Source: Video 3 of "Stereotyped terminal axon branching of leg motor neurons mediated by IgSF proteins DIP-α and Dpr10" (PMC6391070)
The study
The authors follow how motor neuron axons reach and branch on muscles of the developing adult fly leg, by live imaging in pupae and in fixed tissue, and test what the cell-surface immunoglobulin-family protein DIP-α does in the few leg motor neurons that make it.

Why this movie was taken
To watch these axons live in the tibia of a DIP-α mutant pupa, from about 30 h (clock 00:00) to about 38 h (08:30, h:min) after puparium formation, one z-stack every 10 min. Left panel: green only, GFP driven from the DIP-α gene, marking DIP-α-type motor neurons. Right panel: merge with magenta, mCherry in leg motor neurons generally (VGlut); overlap looks white. First-frame labels: αTi-ltm and αTi-tadm, single green axons heading for the tibia long tendon muscle and the tarsal depressor muscle; Ti-ltm and Ti-tadm, lm & rm, the magenta bundles containing them (lm, levator; rm, reductor muscles). Muscles are not labelled. The caption title mentions wild type, but only a mutant animal is described. Scale bar 50 µm.

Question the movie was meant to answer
How do the αTi-ltm axon and its fine endings behave over this period in an animal without normal DIP-α?

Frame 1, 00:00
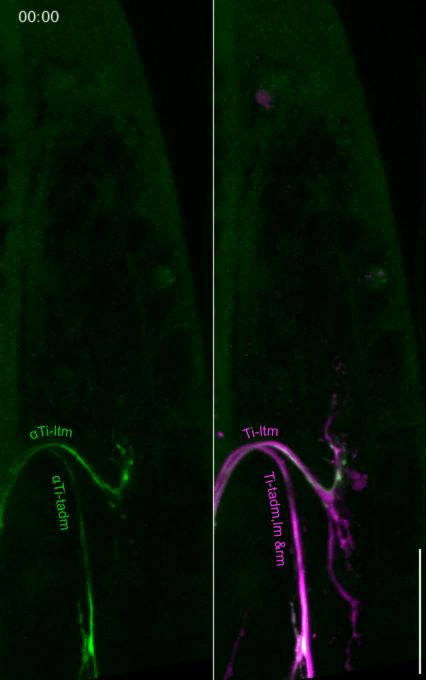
Motor neurons in the Drosophila thoracic nerve cord send axons into the developing leg, where they leave shared bundles at set points and branch on particular muscles. Their tips extend filopodia that sample nearby cells; contacts that adhere can be stabilised into branches, while others are withdrawn. DIP-α is a surface protein that, in other work, binds the partners Dpr6 and Dpr10, so it could help an ending recognise or hold its muscle. Here the GFP reports DIP-α gene activity, not working protein, so the mutant neurons can still be followed. The test is whether αTi-ltm can build and keep its endings without DIP-α, with mCherry-labelled neighbours for comparison.

At about 30 h, αTi-ltm has already travelled with the other axons, separated from the Ti-tadm bundle and followed Ti-ltm to where that bundle splits into two arms. Long-range guidance to this point therefore appears intact in this animal. The axon turns into one arm and ends in a short tuft of fine, beaded processes, probably exploratory filopodia, with only faint extensions toward the other arm. The neighbouring Ti-ltm axons reach farther both ways. αTi-tadm runs along its own bundle and also bears fine side processes.

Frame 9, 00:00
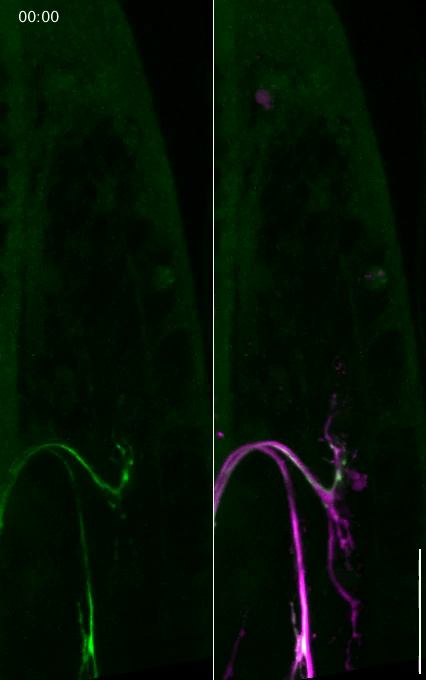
No developmental time has passed: the clock still reads 00:00 and αTi-ltm, its terminal tuft and the mCherry-labelled Ti-ltm arms are identical, so this is the same z-stack held on screen while its labels are removed. The stillness therefore says nothing about whether the mutant endings are stable. In other growing axons filopodia extend and retract within minutes, so even the first 10-min step could show turnover here.

This remains the baseline at about 30 h. αTi-ltm has one main tuft in one arm of the split, and only faint, broken signal toward the other. If DIP-α is needed mainly to hold contacts with muscle, αTi-ltm should keep producing fine processes but fail to consolidate them. If it is needed for outgrowth itself, few new processes should appear. The Ti-ltm neighbours will help separate either outcome from a general decline of the leg.

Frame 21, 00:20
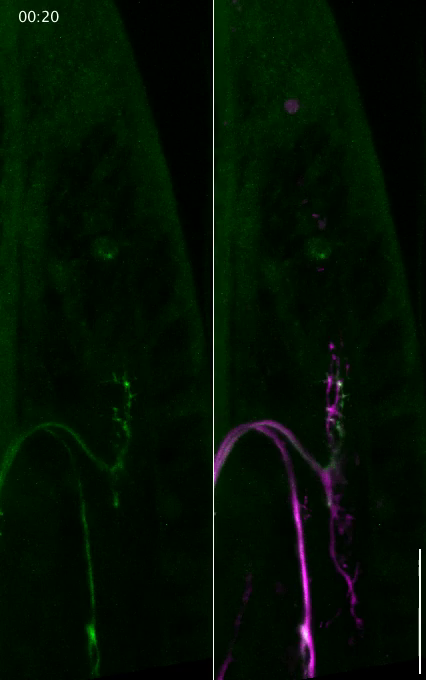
ΑTi-ltm is growing without normal DIP-α. Measured from the split, its continuous ending lengthens by about 60% in 20 min, from about 23 to 37 µm. Most of that reach appears by 00:10 as a faint, thin process. By 00:20 it is a brighter, beaded strand with short side filopodia, including a cluster near its far end. Actin-driven protrusion probably makes these fine processes, and membrane and GFP may then fill the leading strand.

The new growth runs beside Ti-ltm processes in the same arm and stays within their reach. These neighbours show little net advance, so αTi-ltm is catching up, perhaps using them as a substrate. Toward the other arm it keeps only a short stub, and the fainter specks farther out are gone.

This argues against a simple block to outgrowth or filopodium formation. It does not yet show whether the processes will last. The whole split has meanwhile moved about 10 µm toward the proximal tibia, so the axons are being carried through the leg as their endings grow, and lengths are best judged from the split.

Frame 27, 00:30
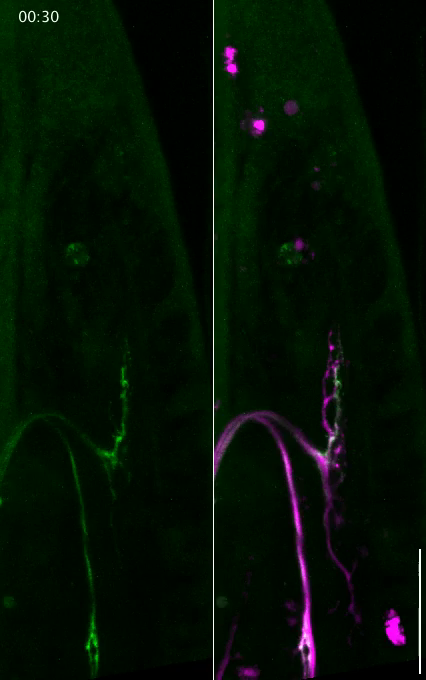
Without normal DIP-α, αTi-ltm is still extending, and its fine endings are being remodelled within a single 10-min step. The longer arm now carries a more continuous GFP strand with fewer side filopodia. A faint, thin process leads from its tip, so total reach from the split rises from about 38 to 48 µm, almost level with the Ti-ltm neighbours, which have not advanced. Probably many side filopodia withdrew while protrusion continued along the main axis; some could also have moved out of the imaged depth.

Toward the other arm, the stub has given way to thin, broken processes, with a faint thread reaching nearly 40 µm beside Ti-ltm. The earlier loss of specks there was therefore not lasting abandonment. αTi-ltm can explore both arms, but neither new thread has yet shown that it can persist.

The bright mCherry bodies that appear suddenly away from the axons are probably wandering hemocytes or debris, not new neuronal growth.

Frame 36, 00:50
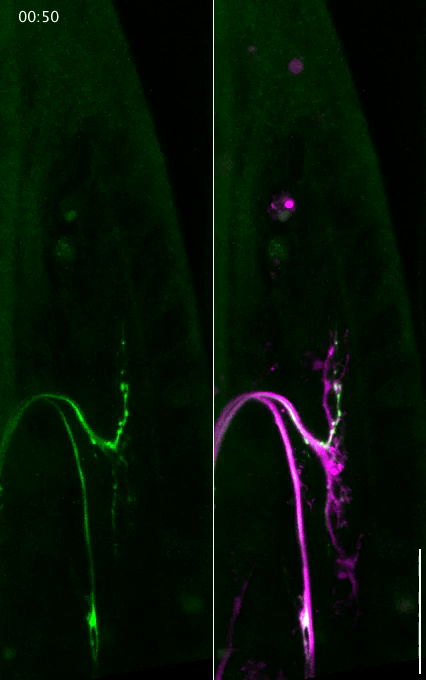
ΑTi-ltm has shifted from extending to remodelling without normal DIP-α. Its longer arm still reaches about 48 µm from the split, so the rapid advance has paused. The outer part remains a thin, beaded thread, while the inner part is brighter and more swollen in places. These swellings may be membrane or cargo collecting at sites where side filopodia withdrew, but they do not show synapse formation.

Toward the other arm, several fine processes spread out at 00:40, then mostly thin to one broken thread just over 40 µm long by 00:50. That route has now been occupied for about 20 min, though the thread has not thickened.

The Ti-ltm neighbours sprout fine, frilly processes along this second arm at 00:40, so the surroundings still permit branching. By 00:50 a dense, granular mCherry mass also sits just past the split, and another lies by the far ending. Their rounded, lumpy form suits wandering cells pressed against the axons as well as new neuronal growth.

One separate mCherry-bearing body travelled about 30 µm through the leg in 20 min. Hemocytes roam the lumen of the pupal leg (PMC11611951), so this is probably one of them, carrying engulfed debris.

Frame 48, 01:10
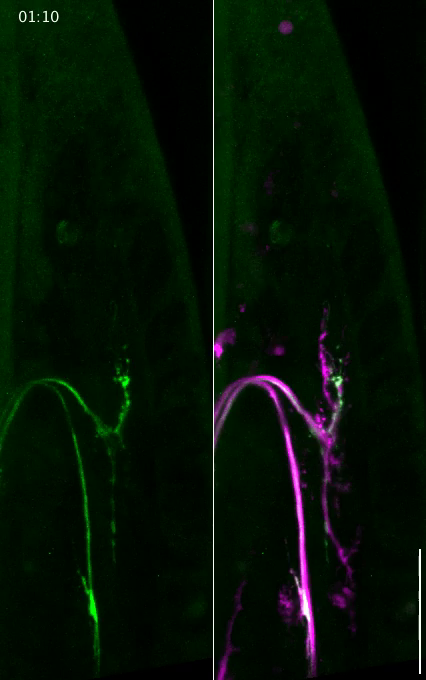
Without normal DIP-α, αTi-ltm is partly withdrawing in the first arm: its strand shortens from about 48 µm to 35 µm by 01:00, ending in two fine prongs. By 01:10 those prongs have collapsed, leaving a bright cluster about 20 µm from the split, scattered beads to about 33 µm and a faint trace toward 50 µm. Retracting filopodia probably gather membrane into the cluster, while the beads may be varicosities on threads too thin to see, or shed fragments.

The Ti-ltm neighbours still fill that arm to about 50 µm, so the arm has not simply left the imaged depth and the withdrawal is not shared by the whole bundle. The granular mCherry mass that lay at the split through 01:00 has gone by 01:10. That is faster than a branch would normally be dismantled, so it was probably a passing cell rather than Ti-ltm growth.

αTi-ltm's second route instead persists, reaching just over 50 µm as one beaded thread, slightly clearer than before. The ending is therefore redistributing, with poor consolidation in one arm. Failed adhesion to muscle would fit, but one retraction cannot separate that from normal exploration.

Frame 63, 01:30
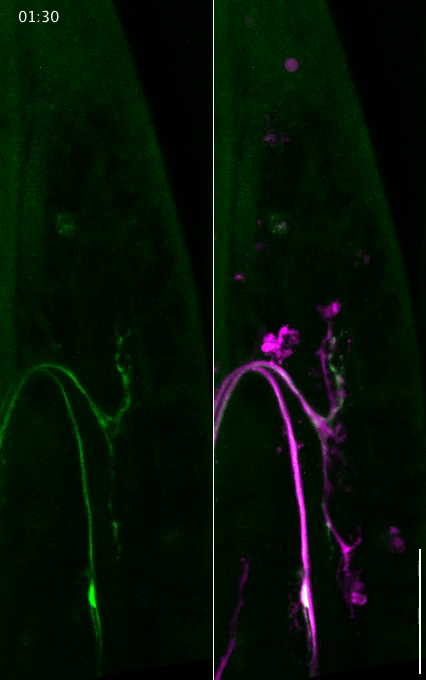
Without normal DIP-α, αTi-ltm rebuilds the reach it had just lost in the first arm. By 01:20 the collapsed cluster has resolved into one beaded strand with a bright swelling about 18 µm from the split, reaching about 36 µm. By 01:30 the swelling has dispersed and the ending is a dimmer, looser set of beaded processes of similar length. Membrane held in the swelling probably fed this renewed protrusion. The 01:10 retraction therefore looks like one turn of a cycle rather than lasting loss of the arm, though the arm is still not consolidating.

Fine filopodia also fan out from the split at 01:20 and are mostly gone ten minutes later. Frilly processes of the Ti-ltm neighbours come and go there too, so rapid turnover is shared.

The second thread holds at just over 50 µm, with a bead persisting near 40 µm. That may mark a stable contact, though no branch has thickened there. αTi-tadm has drawn in its side processes around a compact swelling.

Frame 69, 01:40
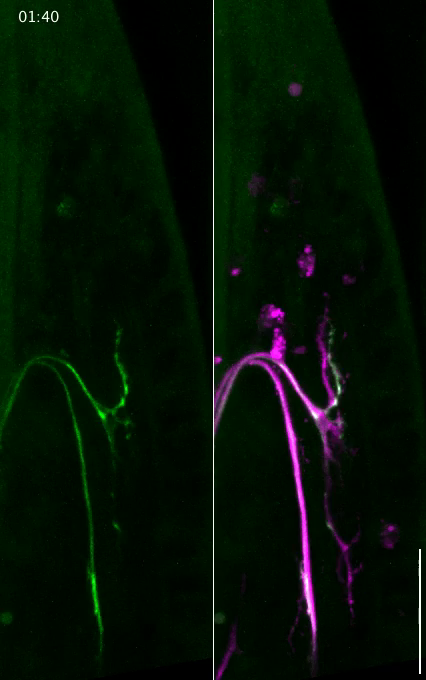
Without normal DIP-α, αTi-ltm is condensing its ending in the first arm rather than lengthening it. The loose set of processes has resolved into one brighter, more continuous beaded strand, still about 36 µm from the split. Side filopodia have probably withdrawn or merged into it, but a similar strand at 00:30 later broke down, so this is not yet lasting consolidation.

New short, beaded processes emerge at the split, showing that αTi-ltm can still initiate protrusions. Its second thread has become fainter and lost most of the length beyond its bead, which remains over 40 µm out. The persistent bead may mark a contact that resists withdrawal, though no branch has formed there.

The Ti-ltm neighbours keep slender branches at their far second-arm ending. A rounded, granular mCherry body that lay against that ending at 01:30 has left, most likely a hemocyte moving on, so the ending itself need not have changed much. αTi-tadm's compact swelling has spread along its axon, consistent with redistributing membrane or cargo rather than a fixed terminal.

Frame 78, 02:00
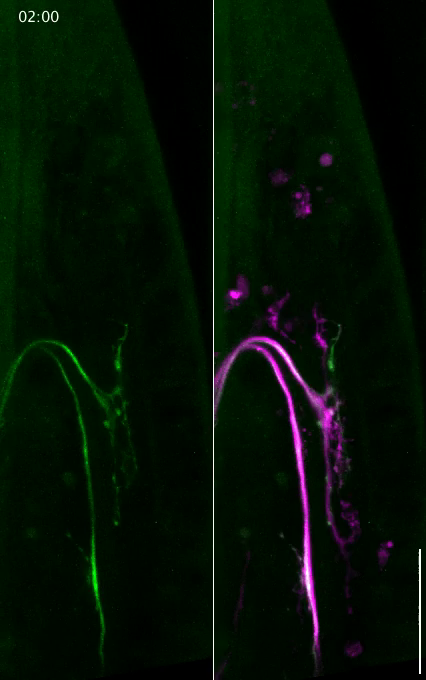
Without normal DIP-α, αTi-ltm pulls back in the first arm while building a richer ending in the second. The strand that had condensed by 01:40 shortens from about 36 to 23 µm by 01:50 and gathers into a bright swelling, so it was not consolidated. By 02:00 the swelling has shrunk and a thin, hooked process reaches about 28 µm, probably a new filopodium drawing on that membrane.

In the second arm, beads fill in along the faint thread out to its persistent far bead, about 50 µm from the split. Beside it, a looser beaded process grows roughly 35 µm, with fine cross-links. The far bead outlasted the thread's fading, which strengthens the case for a held contact there, though neither strand has thickened.

The Ti-ltm neighbours sprout dense frills along the same stretch, so both may be responding to a shared local cue, or αTi-ltm may be following them. αTi-tadm regrows side filopodia around its swelling, one nearly 20 µm long.

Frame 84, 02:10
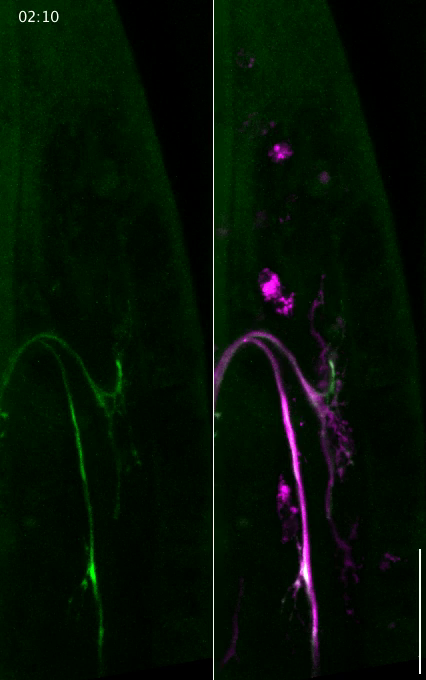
Without normal DIP-α, αTi-ltm thins out its newest growth while keeping a short core in the first arm and the older thread in the second. In the first arm, the hooked process is gone and GFP is concentrated in a thicker strand ending about 14 µm from the split. Faint specks continue to roughly 37 µm, so very fine processes or remnants may extend beyond it.

The looser second-arm process, prominent at 02:00, is now reduced to scattered beads, whereas the older thread still reaches nearly 50 µm, although its far bead has dimmed. The shared trunk is dimmer too, so some of this fading may reflect a depth change. Length therefore supports a held contact better than bead brightness does.

A thin Ti-ltm process lengthens in the first arm to nearly 50 µm, so growth there remains possible as αTi-ltm's core shortens. αTi-tadm gathers into a bright swelling bearing branched filopodia, showing that this DIP-α-type axon can still form side processes.

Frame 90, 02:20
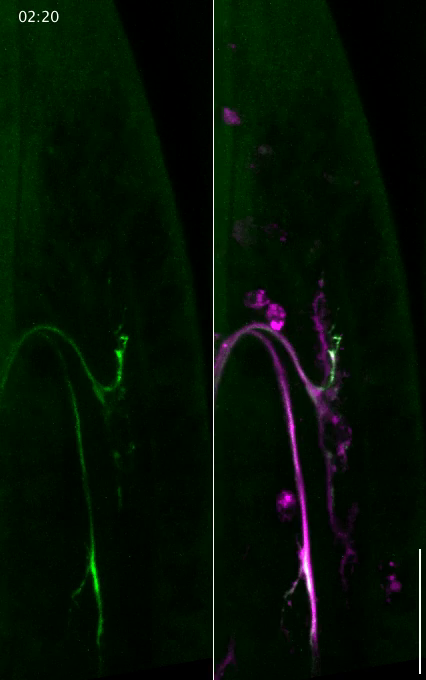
Without normal DIP-α, αTi-ltm starts another protrusive cycle in the first arm while its second-arm thread becomes harder to trace. The short core left at 02:10 now widens into a bright, wedge-shaped swelling about 16 µm from the split. A fine, hooked process grows from it to about 22 µm, with detached specks farther out. As in earlier cycles, the swelling probably feeds membrane into new filopodia, so the core works as a base for repeated probing.

In the second arm, only isolated beads and a short segment remain, but that segment still lies about 47 µm out, beside the continuous Ti-ltm bundle. The thread may be thinning between held points or breaking up; dim GFP cannot distinguish these.

Ti-ltm neighbours thicken and loop along the first arm, while their second-arm frills collapse into rounded swellings, so remodelling is again shared. αTi-tadm replaces its branched tuft with one beaded side process over 20 µm long, showing that a DIP-α-type axon can extend a long side process here.

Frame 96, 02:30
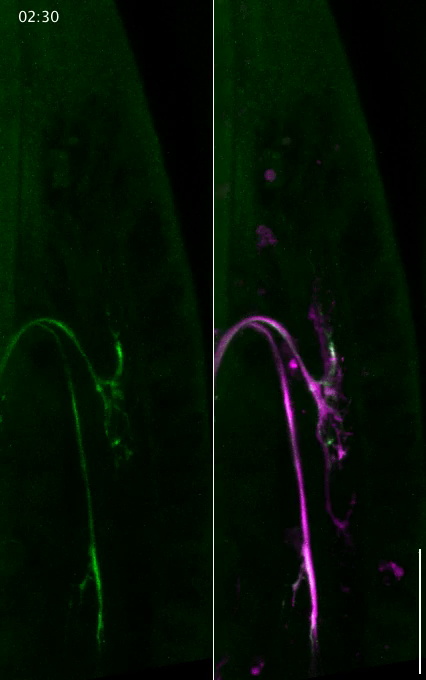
Without normal DIP-α, αTi-ltm shifts its fine growth back toward the split and the near part of the second arm. There, the isolated beads give way to looping, beaded processes that reach about 28 µm from the split and end in a small cluster. They could be new filopodia or a refilling of threads that had become too thin to see.

Farther out, the GFP segment near 47 µm is no longer visible, although a thin Ti-ltm process still runs through that stretch. This weakens my idea of a held contact there: the far point lasted for many steps but probably let go, unless its thread is now below detection.

In the first arm, the wedge and hook resolve into a narrower strand of about 20 µm with a faint tip, so the core persists without thickening into a branch. Ti-ltm's rounded swellings reopen into frills beside the new loops, and αTi-tadm's side process shortens, so turnover remains shared.

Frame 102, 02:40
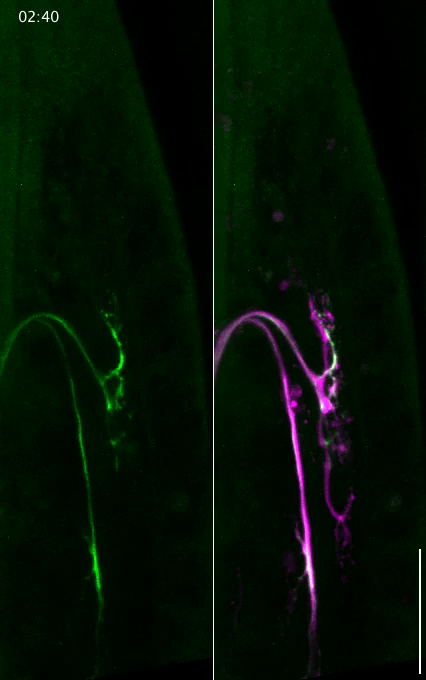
Without normal DIP-α, αTi-ltm swings its growth back into the first arm as its second-arm loops collapse. In the first arm, the narrow core is now a brighter, continuous strand that curves to about 27 µm from the split and ends in a hooked spray of beaded filopodia reaching about 35 µm. This is another protrusive cycle from the persistent base, so the strand's thickening is not yet lasting consolidation.

In the second arm, the looping processes give way to short, bright stubs ending in a swelling about 14 µm out, with isolated beads to about 36 µm. The swelling probably gathers membrane from withdrawn loops.

The Ti-ltm neighbours also condense at that site, and their frills beyond it break into beads, so the collapse is shared. Their far second-arm ending nevertheless sprouts new fine processes, reaching nearly 80 µm from the split, where αTi-ltm has no visible GFP. Stronger mCherry may exaggerate this, but the arm still permits growth. αTi-tadm's longer side process has been replaced by short filopodia.

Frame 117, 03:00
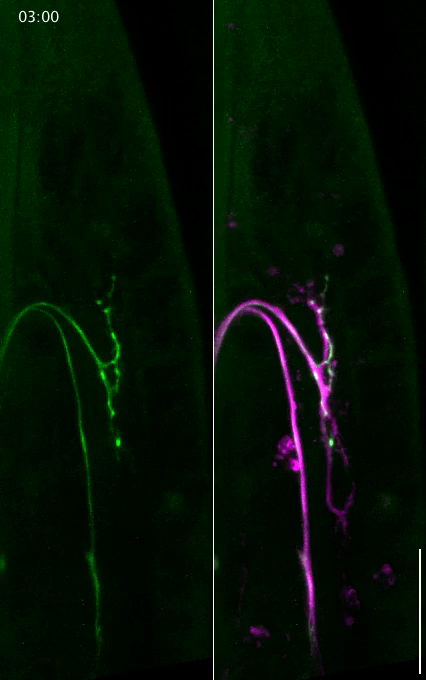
Without normal DIP-α, αTi-ltm again invests in both arms, then trims the new growth to sparse beaded strands. In the second arm, the collapsed stubs send out a brush of parallel, beaded processes by 02:50, reaching about 30 µm from the split. By 03:00 the brush has been pruned to one strand of about 20 µm, with a separate bright bead near 32 µm. Withdrawn filopodia probably gathered membrane into that bead, still linked by a thread too thin to see, but a shed fragment is possible.

In the first arm, the thick core and hooked spray thin into a forked, beaded strand. Its reach stays near 35 µm, and one fine prong now runs slightly beyond the visible Ti-ltm processes, so αTi-ltm is not limited strictly to following them.

The Ti-ltm neighbours lose most of their frills and the far second-arm ending shortens from about 80 to 70 µm, while αTi-tadm loses nearly all its side filopodia. Pruning is therefore shared, though the Ti-ltm bundle keeps a continuous far branch where αTi-ltm has none.

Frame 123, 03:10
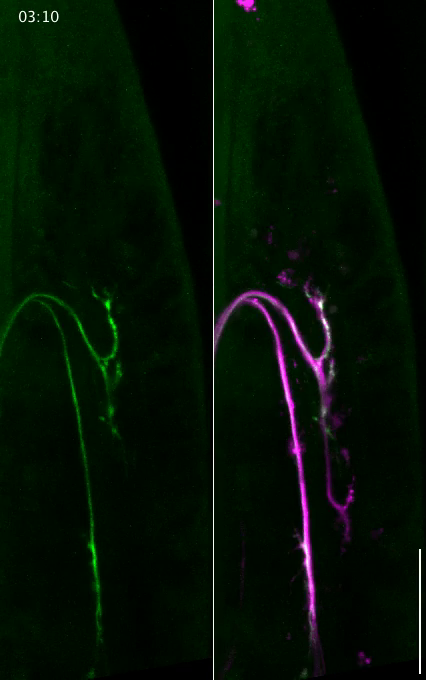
Without normal DIP-α, αTi-ltm rebuilds a thick core in the first arm and reopens fine processes in the second. In the first arm, the forked, beaded strand becomes a brighter, continuous one that ends in a branched spray about 28 µm from the split. The prong that had run past the Ti-ltm processes is gone, so that lead did not last. Membrane from withdrawn prongs probably thickened the core and fed the new spray, as in the cycle at 02:40.

In the second arm, the bright bead near 32 µm is replaced by short filopodia at about the same distance, with a faint thread to roughly 40 µm. This favours a bead still linked to the axon over a shed fragment. These processes remain thin and loose.

The Ti-ltm bundle keeps its continuous far branch at just over 70 µm, now with a beaded side ending. αTi-tadm regains a swelling with short side processes, so renewed protrusion is shared too.

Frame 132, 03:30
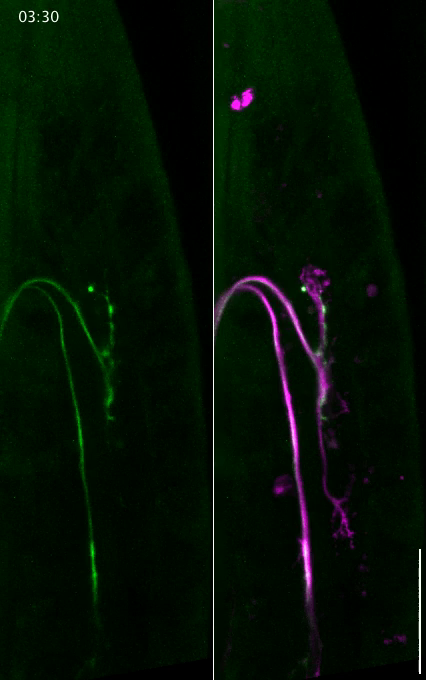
Without normal DIP-α, αTi-ltm again loses the thick core it had rebuilt in the first arm. By 03:20 the branched spray is gone, leaving a shorter strand and a bright, rod-like GFP body beside its tip, where one prong of the spray had been. By 03:30 the strand is a thin row of beads reaching about 30 µm, and the body is round. This is probably membrane from a collapsed prong, either a bulb on a very fine thread or a shed fragment.

In the second arm, the short filopodia first withdraw to one beaded process ending about 27 µm out. Its inner part then thickens into a swelling about 18 µm from the split, with a small hooked tip, so the ending shifts material without advancing.

By 03:30 a dense, lumpy mCherry cap covers the first-arm tip of the Ti-ltm neighbours, right beside the round GFP body. It could be frilly axon growth or a hemocyte settled on the tip, which might then take up a shed fragment; no uptake is visible. The neighbours' far second-arm ending is finely branched, so that arm still supports growth while αTi-ltm thins. αTi-tadm also loses most side processes, so pruning alone is not unique to αTi-ltm.

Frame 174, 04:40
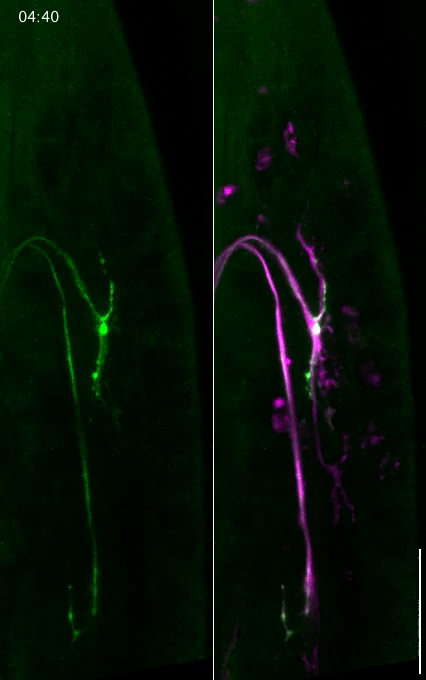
Without normal DIP-α, αTi-ltm draws material back to the split and the near second arm while its outer endings stay thin. A swelling appears at the split by 03:50, persists and is largest at 04:40. Membrane and cargo from withdrawn processes probably pool there, making it a longer-lived base than the earlier transient swellings.

In the first arm, the beaded row holds near 20 µm, dims and is a strand of about 15 µm at 04:40, with separate beads to roughly 27 µm. In the second, a steadier strand holds to about 25-30 µm throughout the hour. Its tip sprays filopodia toward the Ti-tadm side at 04:10, loses them by 04:20, then sends thin processes to about 40-45 µm at 04:30. Near growth is therefore beginning to last in this arm, while outer growth is still exploratory. The detached body seen at 03:30 is gone by 03:40, whether reabsorbed, cleared or out of depth.

The split itself has now travelled nearly 70 µm toward the proximal tibia since 00:00, so αTi-ltm is holding this strand while the whole bundle slides through the leg. The Ti-ltm neighbours keep a slender first-arm process and a far forked branch near 80 µm. αTi-tadm's earlier swelling flattens, while a hooked, beaded process, probably its own, becomes clear beside its distal end.

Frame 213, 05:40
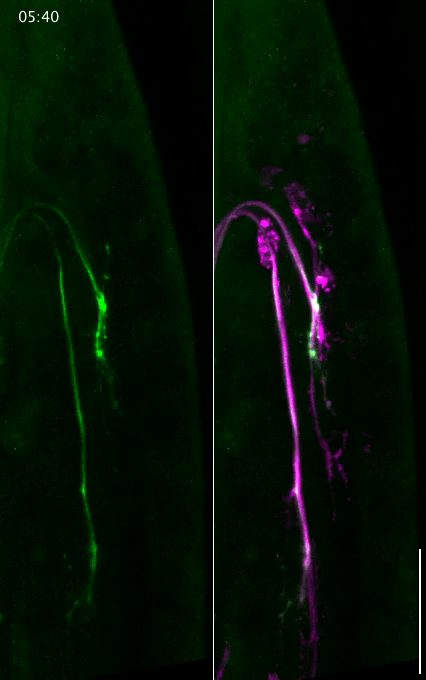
Without normal DIP-α, αTi-ltm shifts most of its ending into the near part of the second arm. The pool at the split, after lasting about an hour, disperses by 05:00 into dim, beaded processes. A new swelling then gathers about 16 µm into the second arm by 05:10, with fine filopodia reaching about 45 µm. By 05:30 the material has spread into a thick strand, still about 24 µm long at 05:40. Membrane and cargo probably move within the axon to whichever part is protruding, but the near strand itself is now kept from step to step. Beyond it, thin processes change shape yet keep returning to the same 40-50 µm stretch, which could mark a weakly held contact.

In the first arm, αTi-ltm keeps only a faint, beaded row of about 20 µm. The Ti-ltm neighbours still hold a branched ending near 80 µm in the second arm, so αTi-ltm is not simply sharing a general retreat. Granular mCherry bodies, probably hemocytes, lie against both bundles and change place between steps.

αTi-tadm's hooked process extends distally by 05:10, then shortens to a dim tuft, and now connects visibly to its axon, supporting that it belongs to this neuron.

